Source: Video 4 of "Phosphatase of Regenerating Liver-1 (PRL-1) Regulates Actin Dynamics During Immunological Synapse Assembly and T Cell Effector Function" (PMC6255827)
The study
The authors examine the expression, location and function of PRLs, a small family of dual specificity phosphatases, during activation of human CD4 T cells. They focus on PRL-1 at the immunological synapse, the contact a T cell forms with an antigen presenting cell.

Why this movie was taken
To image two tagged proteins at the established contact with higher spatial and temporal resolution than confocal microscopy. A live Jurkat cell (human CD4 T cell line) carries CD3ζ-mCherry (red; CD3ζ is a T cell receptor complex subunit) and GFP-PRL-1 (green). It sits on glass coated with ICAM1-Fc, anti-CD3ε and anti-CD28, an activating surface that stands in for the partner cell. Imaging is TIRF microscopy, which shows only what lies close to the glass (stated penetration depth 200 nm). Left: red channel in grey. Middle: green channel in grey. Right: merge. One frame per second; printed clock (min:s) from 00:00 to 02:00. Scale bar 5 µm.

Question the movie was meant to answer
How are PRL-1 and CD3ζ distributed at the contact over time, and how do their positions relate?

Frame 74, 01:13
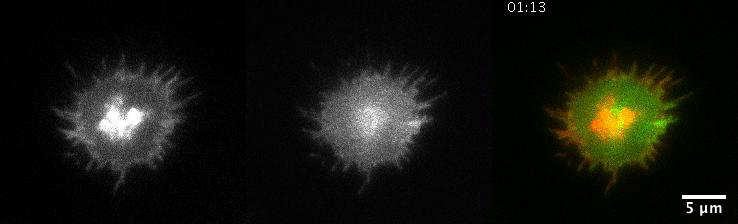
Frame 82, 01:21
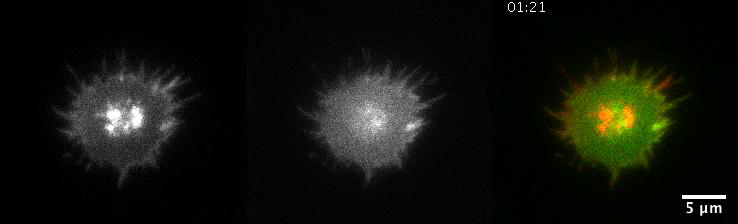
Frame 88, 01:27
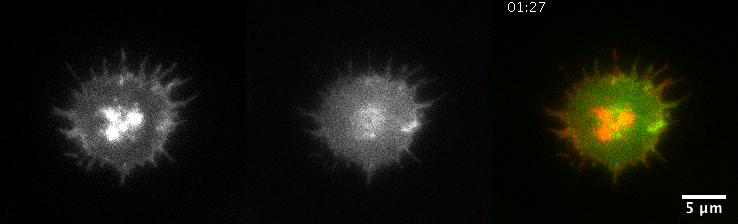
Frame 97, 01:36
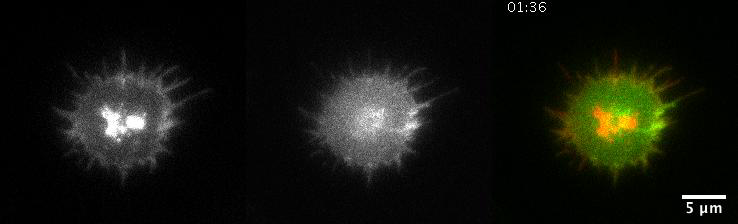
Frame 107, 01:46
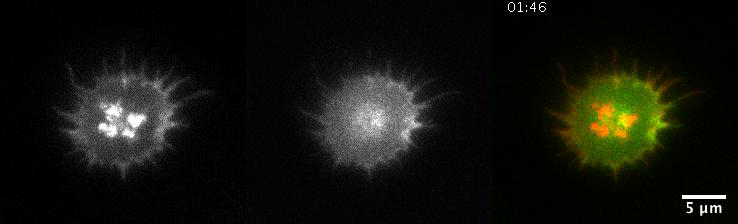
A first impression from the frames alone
PRL-1 builds up at one margin before CD3ζ does, then changes from wedge to patch to knot as the edge remodels. Seen: from about 01:08 PRL-1 forms a bright wedge at one edge sector with little CD3ζ gain. It is a strong streak at 01:21-01:25, a broad patch at 01:39, and a knot at an indented edge by 02:00. CD3ζ brightens there only from about 01:20. A spike in this sector lengthens around 01:30, after the PRL-1 rise. The same sector held a fold and knot at 00:45 and bright PRL-1 spikes at 00:49-00:54. Known: PRLs are prenylated and have been linked to adhesion and cytoskeletal control in other cells. Inference: PRL-1 may be recruited to a membrane site that is about to protrude or retract, separately from the receptor. Alternatives are a raised fold, closer contact, or focus that differs between channels.

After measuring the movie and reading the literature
Phosphatase and receptor brighten together at one edge
In one T cell, PRL-1 does build up at one edge of the contact, but the receptor subunit CD3ζ draws the same shape there in the same frames; PRL-1's total signal rises a few seconds earlier in this single event, which did not repeat at most other sites, and the edge under the patch barely moves.

Needed but impossible here: a neutral membrane marker and more cells. Everything below concerns one event in one cell.

From about 01:08 a bright PRL-1 wedge forms at the lower right of a T cell contact. The first reader took it as PRL-1 arriving before CD3ζ at a site about to move.

The patch is real. Relative to other rim, PRL-1 rises 1.76-fold, the largest gain of 36 rim positions, in stable focus, and its shape changes as described.

CD3ζ does not wait until 01:20. At its own contrast, the red rim carries the same wedge in the same frames. It rises 1.52-fold, its fine pattern matches PRL-1 at r 0.86-0.93, best at zero lag, and it is already up 1.24-fold at frames 66-68.

Is there still a lead? The evidence is divided. Total PRL-1 intensity rises 3-10 s before CD3ζ, with a paired interval excluding zero in 7 of 9 measurement choices, and the CD3ζ share dips in frames 71-79. Against it, once the broad local background is removed, none of 5 wedge sites shows a lead; nor do 3 of 3 other steps in this cell, and only 1 of 7 in Video 3 does. None of 33 correlated rim sites here, or 38 in Video 3, has CD3ζ later by five frames. The green/red ratio also drifts by similar amounts where no patch forms. The earlier 00:45 episode, in defocused frames, has the opposite order.

The patch does not foretell movement. Its margin stays within about 0.3 µm, and the spike that lengthens at frames 91-97 stands in the next sector.

My preferred account, a fold or closer contact brightening both labels, is inferred. It fits the shared shape. It does not by itself predict that PRL-1 gains more: PRL-1 also has a cytosolic pool, which should dilute its gain. With a local reference the gains are nearer equal (0.72 v 0.60).

The source paper already reports both proteins together at peripheral dynamic sites, citing this movie and its kymograph, Supplementary Figure 4C (image not viewable). Figure 4 shows Video 3, and Figure 5A a 10 s PRL-1 lead over F-actin in early adhesion. I found no stated lead over CD3ζ. What remains new is one unrepeated, few-second offset, so I score it low.

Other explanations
1. PRL-1 joins the site a few seconds before CD3ζ: about 0.2. For: paired difference excludes zero in 7 of 9 choices, slope dip. Against: 0 of 5 local wedge sites, 0 of 3 events elsewhere in this cell and 1 of 7 in Video 3 at 6 or more frames; cross-correlation peaks at 0 in 4 and 6 px ROIs, where an injected 10-frame delay is recovered; ratio shifts of similar size without a PRL-1 event. Needed and not possible here: neutral membrane marker, prenylation or catalytic mutants in this assay, more cells.
2. It precedes protrusion or retraction: about 0.05. For: a neighbouring spike lengthens at frames 91-97. Against: the margin under the wedge stays within about 0.3 µm. n = 1, so order alone proves nothing.
3. Focus or illumination artefact: about 0.1 for the lead as a full explanation, very unlikely for the patch. Focus is stable from frame 52 and the rest of the rim does not brighten alike.
4. Bleed-through: unlikely; in the very bright red centre the green band-pass slope is 0.10, r 0.28.
The earlier fold and knot at 00:45 lies in defocused frames with red higher than green (1.46 v 1.21), the opposite order.

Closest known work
Nearest: PMC6255827 (source, opened in passages). Same: both proteins at peripheral dynamic sites, in this very movie. Differs: no order between PRL-1 and CD3ζ; it has PRL-1 10 s before F-actin in early adhesion. Left as new: only the unconfirmed few-second lead in one event.
PMC7177812 (opened in passages): GFP-PRL-3 at Jurkat synapses, inside the dSMAC, partly co-localised with CD3ε and F-actin; confocal, no edge kinetics in the passages read.
PMC7793866 (opened in passages): GFP-PRL-1 has fast cytosolic and slow membrane-diffusing pools; no synapse-edge kinetics in the passages read.
PMC6663088 (not opened, search abstract only): polarised TIRF for membrane curvature in a mast cell synapse, a method that could separate fold from recruitment.

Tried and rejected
Simple half-rise gave frame 69 green and 79 red; fits gave 6-7 s and 3-10 s across choices. Cross-correlation is broad: the 8 px ROI peaks at lag 14, and in frames 52-95 the 6 and 8 px ROIs peak at 13-14 with zero-lag r still 0.92, so it cannot exclude a lead by itself. The local-step event test found few events (8 in the main movie, 7 in Video 3), so its power is low. Video 7 gave only 4 usable ROIs and is not relied on. Frames before 15 lie about 10 px off and were not used. Edge-velocity correlation was not run because the wedge edge hardly moves.

